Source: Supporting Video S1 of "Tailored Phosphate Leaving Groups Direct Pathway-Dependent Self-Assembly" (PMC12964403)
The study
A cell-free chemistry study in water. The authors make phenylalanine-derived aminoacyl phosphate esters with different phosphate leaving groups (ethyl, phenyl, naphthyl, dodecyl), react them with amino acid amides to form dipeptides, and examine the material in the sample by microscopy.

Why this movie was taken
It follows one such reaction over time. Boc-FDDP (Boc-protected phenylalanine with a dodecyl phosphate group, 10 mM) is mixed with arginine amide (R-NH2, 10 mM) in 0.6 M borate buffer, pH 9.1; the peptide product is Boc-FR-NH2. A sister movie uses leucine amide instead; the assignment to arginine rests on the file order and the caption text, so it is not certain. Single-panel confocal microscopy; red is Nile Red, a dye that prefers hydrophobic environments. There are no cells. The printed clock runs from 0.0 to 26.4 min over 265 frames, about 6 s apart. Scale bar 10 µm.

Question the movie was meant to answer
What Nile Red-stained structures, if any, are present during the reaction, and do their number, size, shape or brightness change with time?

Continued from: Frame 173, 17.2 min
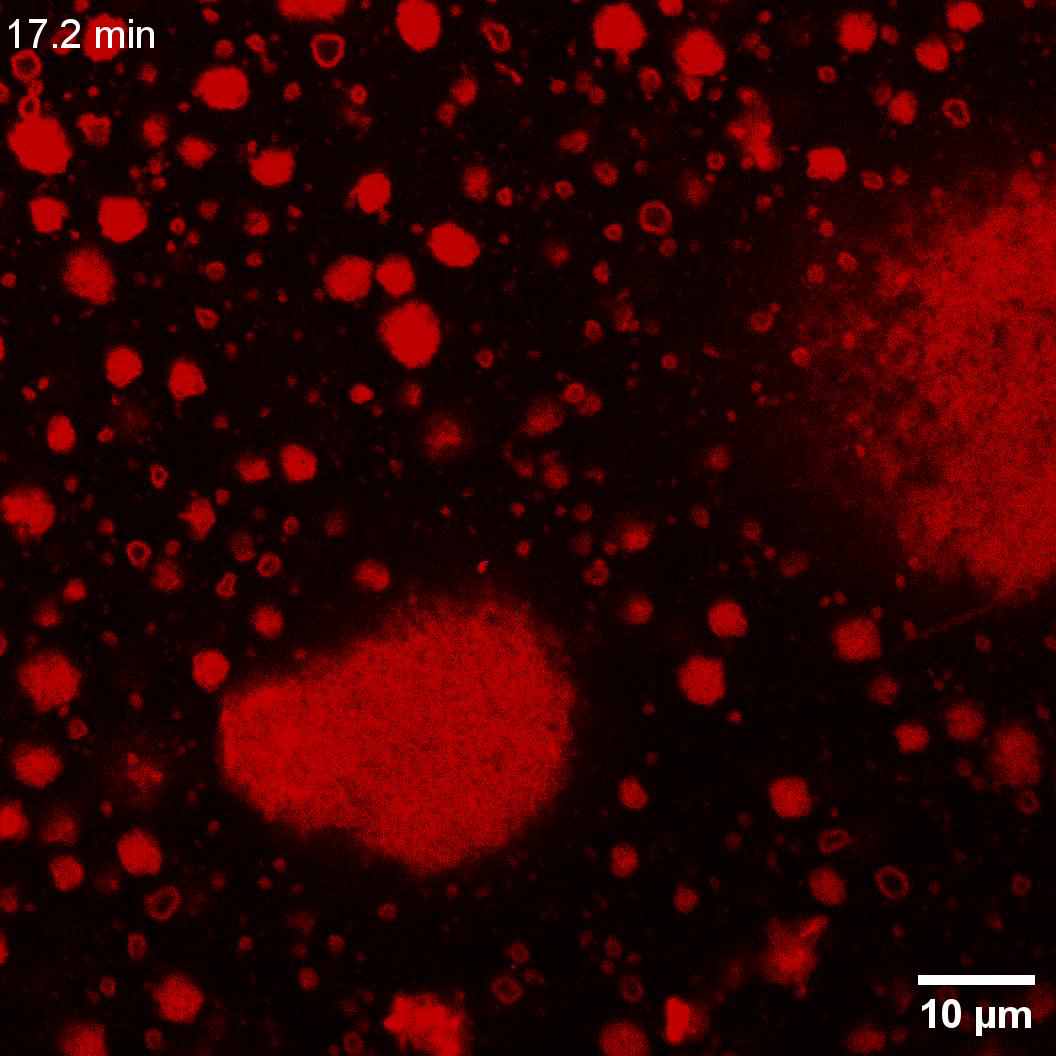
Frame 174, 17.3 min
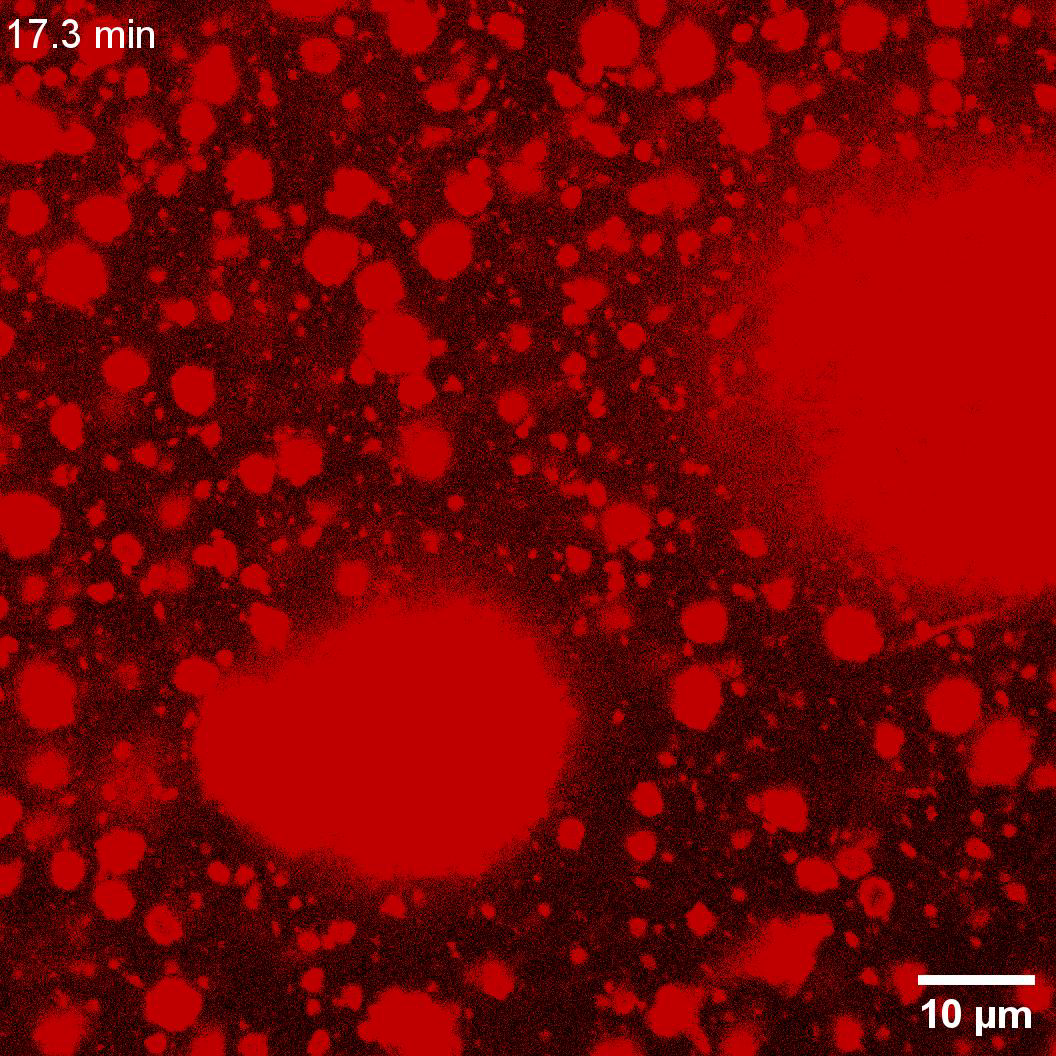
The assemblies probably did not change materially in these 6 s. Nile Red signal rises at once in every body and in the water between them, and the brightest areas flatten to one level, which points to a higher detector or laser setting rather than a burst of amphiphile assembly or dye uptake. The apparent swelling, the filling-in of most rings and the loss of mottling in the giant bodies are therefore not evidence of growth, vesicle collapse or densification. One ring near the lower aggregate still shows a dim centre. The three globules now seem to touch, but their brightened margins cannot establish fusion.

The brighter signal does reveal many faint submicrometre bodies among the globules, so the fine population was not used up; my earlier "thinning" partly reflected weak detection, though real coarsening remains likely. The thread beside the second giant body reappears in place, making a real tubule or strand more credible. Brightness and size in this one frame cannot be compared with those before it.

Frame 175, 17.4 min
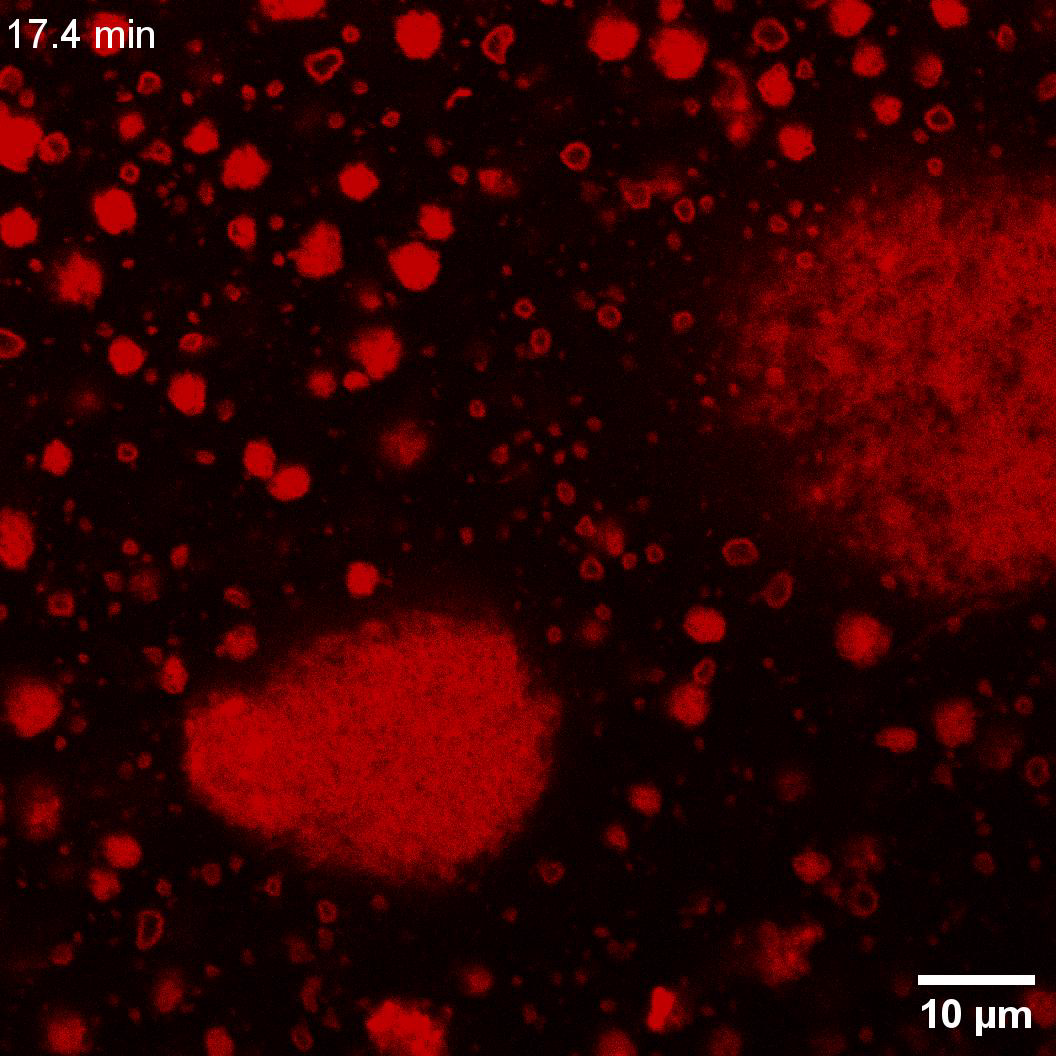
The assemblies came through unchanged. Within 6 s Nile Red signal falls in every body and in the water together, back to its earlier level, and the dim-centred rings and mottled giant bodies return. This supports a brief detector or laser change rather than a burst of assembly, and sizes can be compared with those before it.

Vesicle-like rings remain numerous, about 1–3 µm wide and often angular, so they had not collapsed into globules. The second giant body again shows dim, water-like gaps and a granular margin, while the first looks more finely grained and evenly stained; they may differ in packing or hydration, or be cut at different depths.

In the globule cluster beside the first giant body, one member disappears, probably by leaving focus, and the others stand apart, so the apparent contact of those members was not fusion. Another pair to its left touches yet keeps separate outlines, consistent with stiff or charge-stabilised surfaces. The thread persists only faintly.

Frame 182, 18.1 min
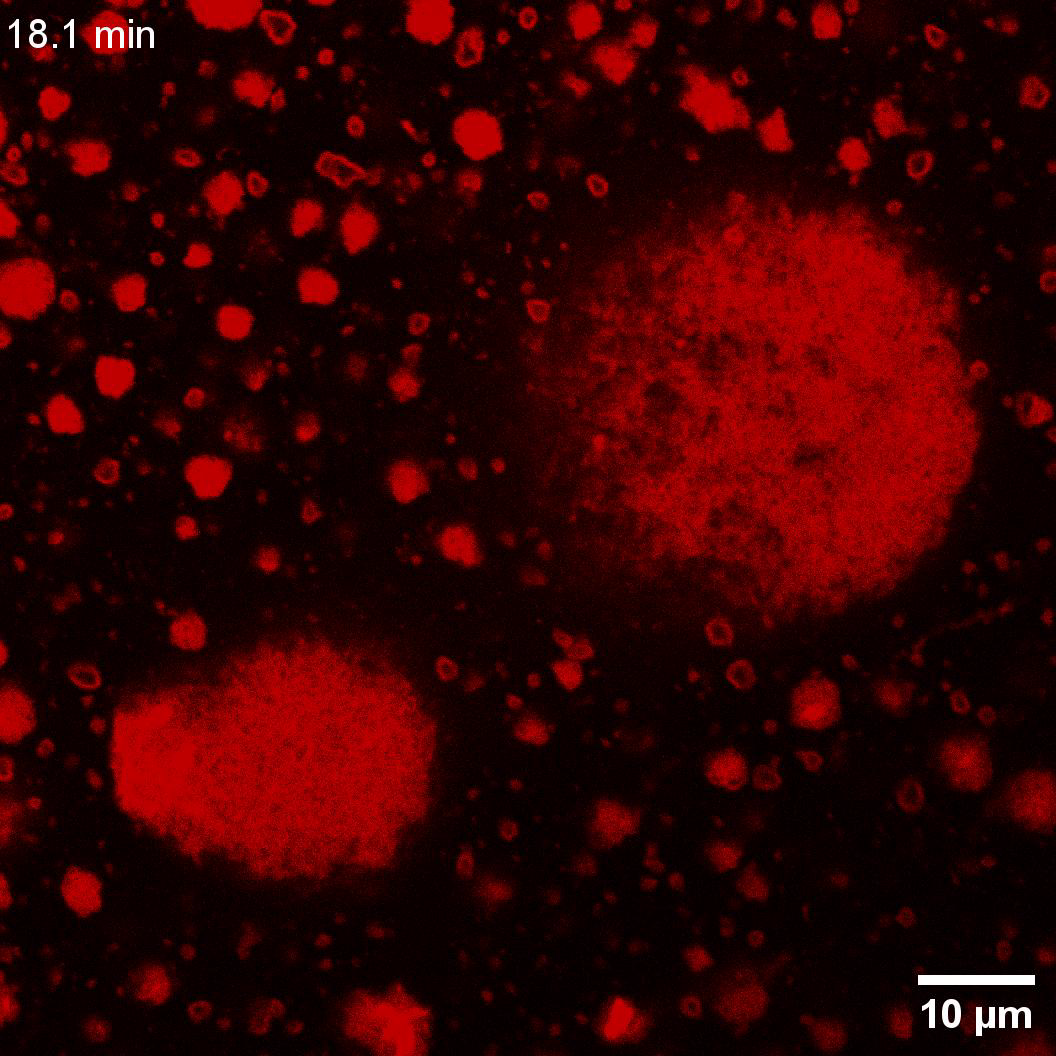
The giant bodies are being carried along and shown at new depths more than they are changing. The second drifts fully into view at about 38 by 36 µm: one side is dense with a fairly smooth curved edge, while the side facing the first body is porous, frayed into specks and pocketed with dim, water-like gaps 2–3 µm wide. This supports a loosely packed amphiphile assembly, although a sloping surface could exaggerate the difference. Its gaps shift within seconds, probably as the focal section changes.

The second body moves roughly twice as far as the first, narrowing their gap from about 15 to 10 µm without contact. Flow varying with depth, or drag near the glass, explains this without attraction. The first body's notch returns, arguing against steady relaxation.

A similar thread remains almost in place while the second body moves away, so it was probably not attached to it. Rings and globules persist, with no visible fusion or conversion.

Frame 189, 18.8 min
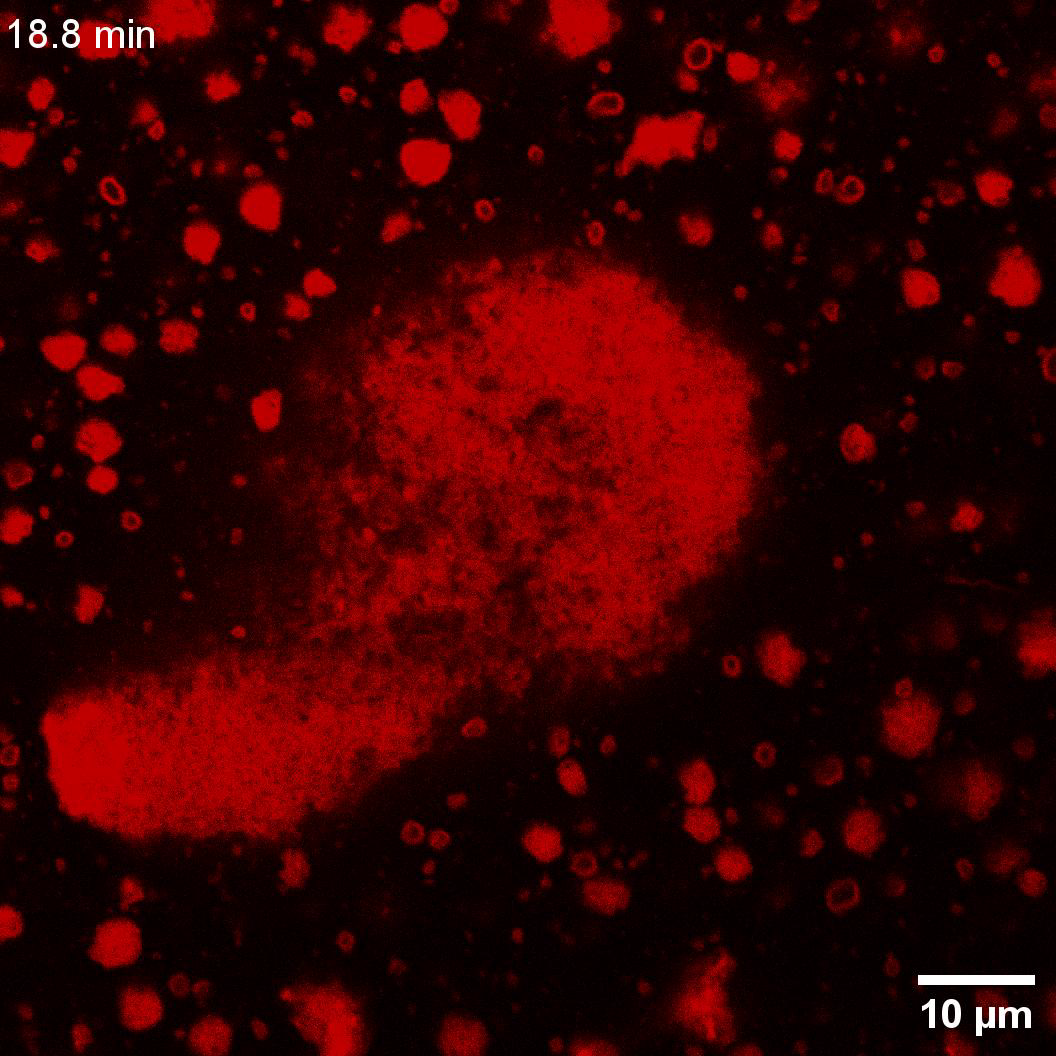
The two giant amphiphile-rich bodies have met and now appear joined, the first apparent merging of large bodies in this movie. The second travels about 19 µm while the first and nearby smaller bodies move only about 4–6 µm, closing the gap. By 18.6 min a faint, speckled Nile Red bridge spans it, and by 18.8 min it has become a broad, porous neck. Depth-dependent flow still explains the approach without attraction, although part of the link may have come into focus from another depth.

The first body also lengthens toward the second, narrows from about 20 to 16 µm and loses its notch. A rigid solid would not do this, so it is probably a soft, loosely packed assembly whose particles interpenetrate or stick, although changing focal section may exaggerate the stretch. The partners keep their textures and the pair has not rounded up, so this looks more like gel-like adhesion or partial coalescence than liquid fusion. Rings and globules persist; nothing indicates a sudden chemical step.

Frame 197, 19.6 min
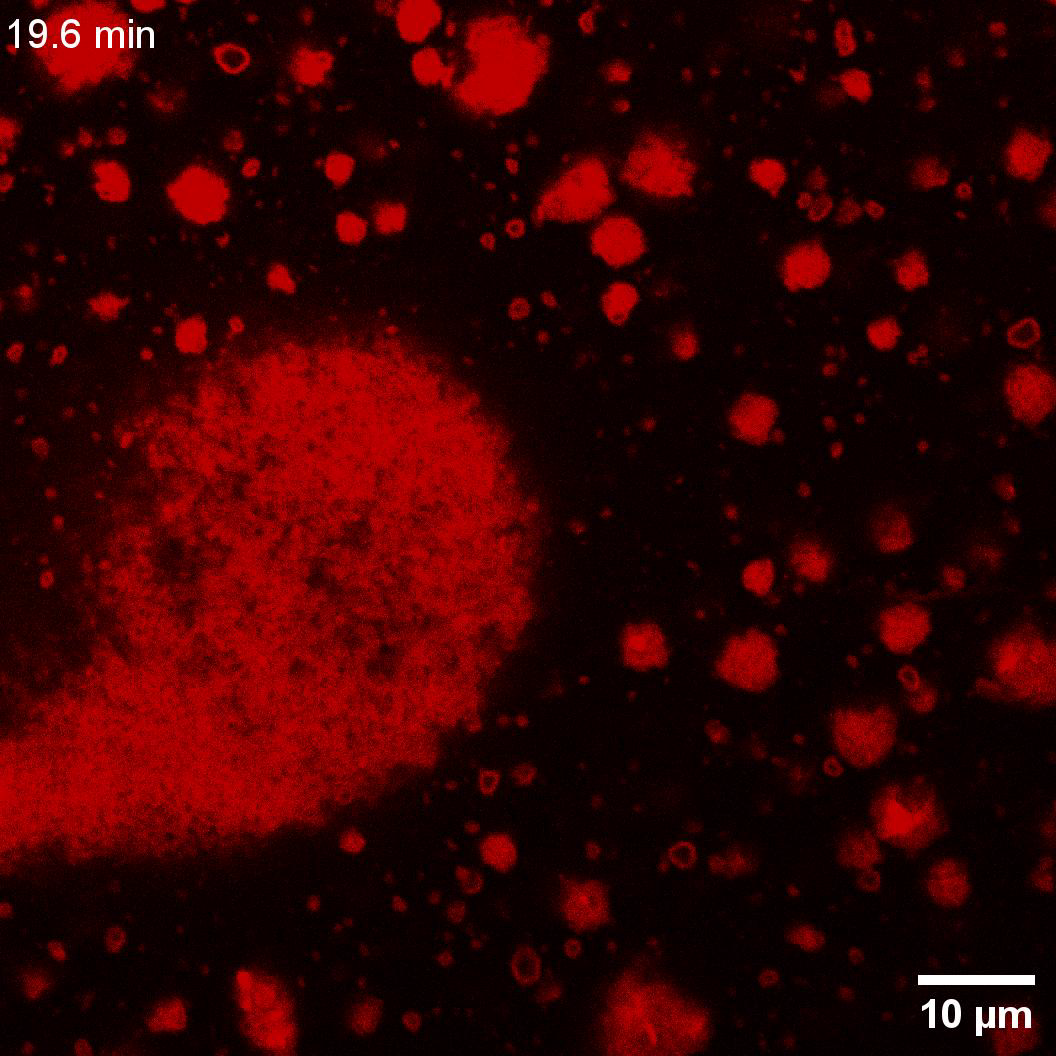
The two giant amphiphile-rich bodies now behave as one connected mass, and their junction is filling in. Between 18.8 and about 19.2 min the porous neck becomes denser and wider. The dent on its lower side then gives way to one continuous convex edge, and no seam or texture boundary remains at 19.6 min. This shifts my earlier reading from adhesion toward slow coalescence: loosely packed assemblies probably rearrange and interpenetrate, although a changing focal section could also fill the neck. The upper side stays concave and the mass has not rounded up, so the material still seems viscous or gel-like. Its dim gaps move and its far edge turns angular, then rounded, within seconds, more likely through focus or rotation.

The mass drifts about 19 µm, three to four times as far as most nearby globules at about 5 µm, again fitting depth-dependent flow; part leaves view, so total growth cannot be judged. Rings persist among globules commonly 4–6 µm wide. Several globules contain a brighter streak within a dimmer halo, perhaps compact or folded material inside looser packing.

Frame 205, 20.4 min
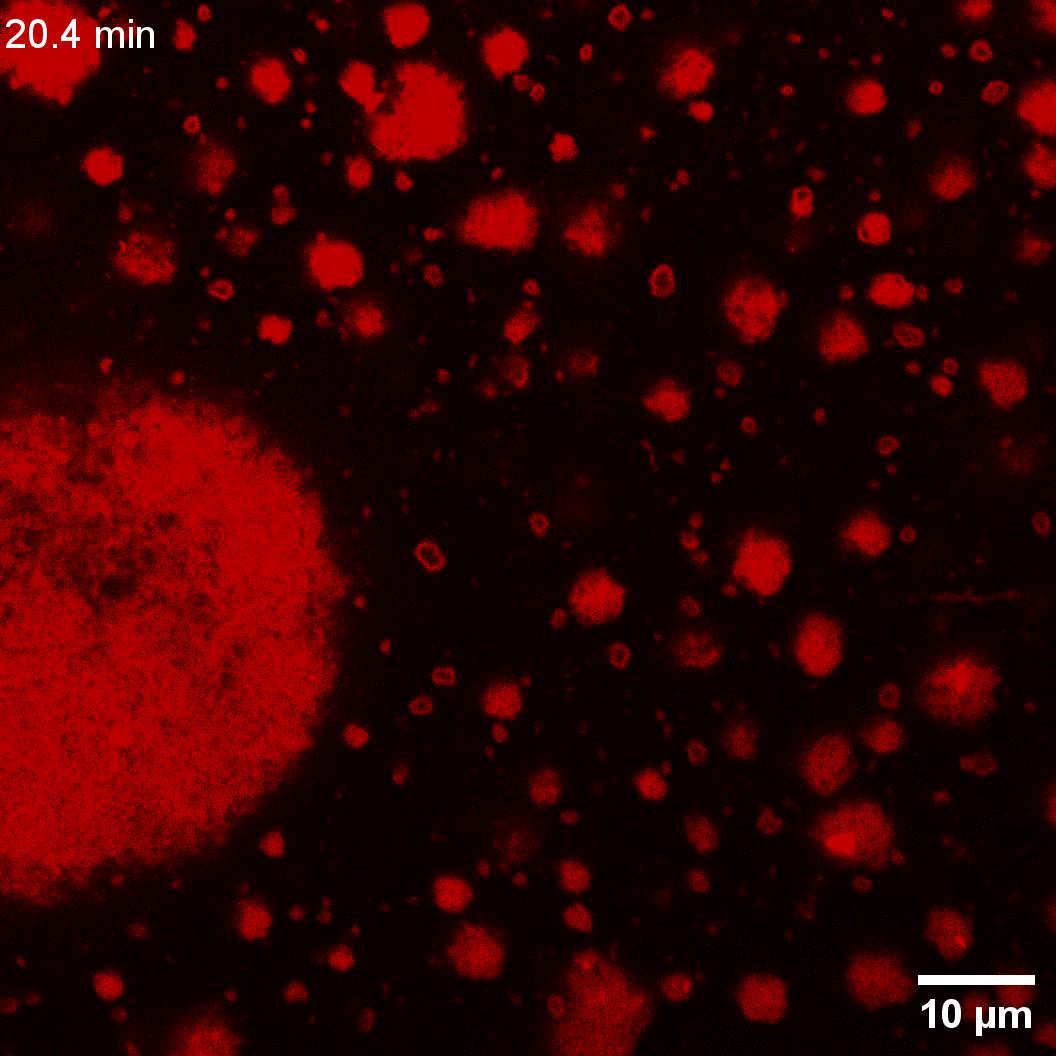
The joined giant mass is mostly being carried out of view, with no clear further chemistry or coalescence. It drifts about 17 µm while nearby globules move roughly 3–7 µm, consistent with the depth-dependent flow inferred before. Its concave upper side is partly overlaid by mottled material within seconds, then leaves the field, so rounding is not established. The visible part now has a denser outer zone around a porous, dim interior, perhaps trapped water; focal change could also rearrange these pockets.

A flexible-looking ring about 2.5 µm wide appears beside the mass at 20.1 min. It goes from triangular to more oval while the mass draws away, so proximity did not lead to capture.

A large globule and its small neighbour touch without rounding up, and the bright wedge in another globule persists, making a compact inner domain more credible. The thread stays nearly stationary while everything drifts past, suggesting that it is stuck to the glass. Rings persist among the globules.

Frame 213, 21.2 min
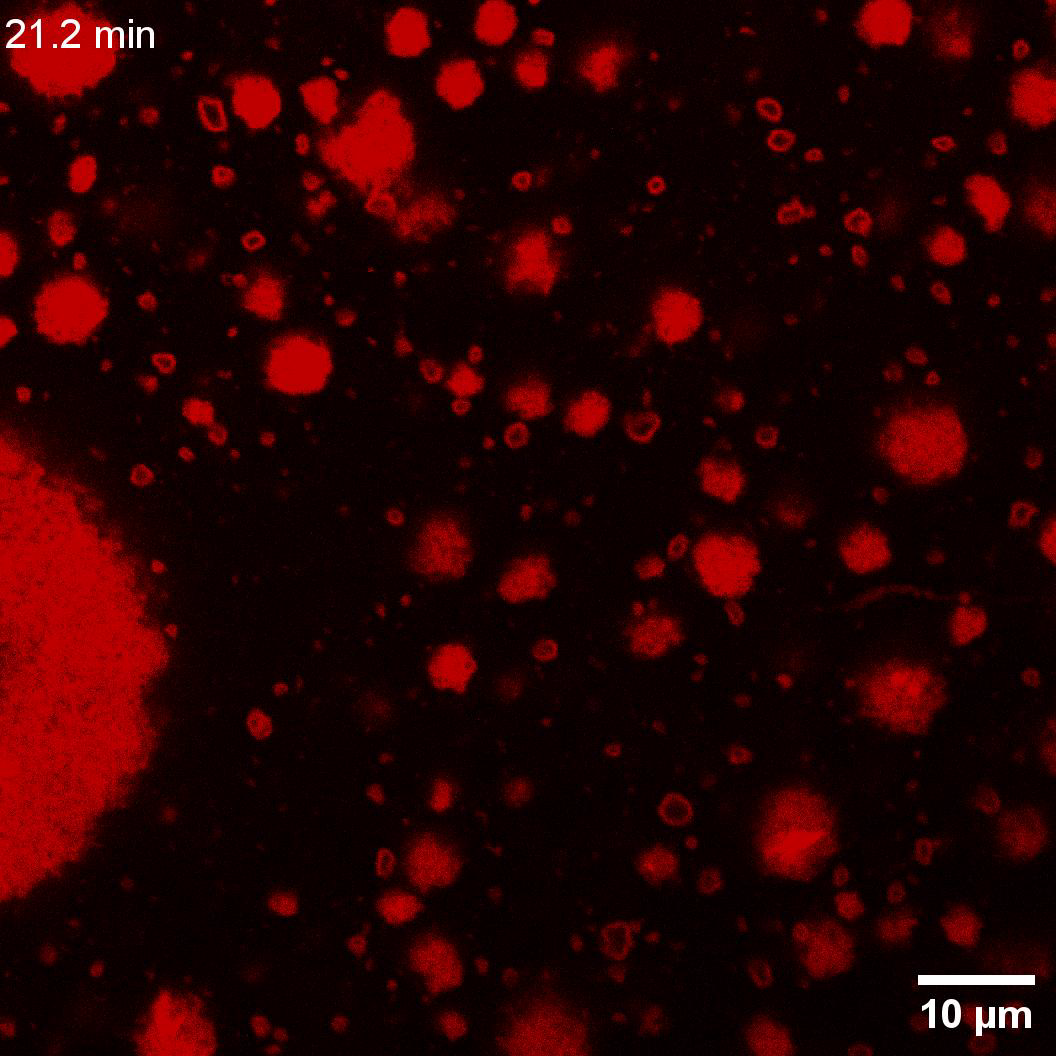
The hydrophobic assemblies are mainly being moved and resampled, but two of the largest globules are closing on each other. Their centres come from about 12 to 9 µm apart, and by 21.2 min a vesicle-like ring is pinched between them as one turns hazy; the outcome is not yet visible. The joined giant mass drifts about 15 µm while most globules move 3–5 µm, continuing the depth-dependent flow. Its visible part looks denser, but the porous interior has largely left view and the remaining pockets change within seconds, so compaction is not established. A speck about 1 µm wide appears to travel just outside its edge throughout, suggesting entrainment or loose attachment rather than uptake.

The large globule and its small neighbour now stand apart, so contact had not made a lasting bond. Another globule beside the mass fades and then returns sharp at about 5.5 µm, showing again that apparent size follows focus. Rings up to about 3 µm remain common, so vesicle-like bodies coexist with globules late in the record.

The thread now arches and shows a longer visible stretch. That modifies my earlier view: it is probably a flexible tubule or fibre, at most partly anchored, rather than fully stuck to glass.

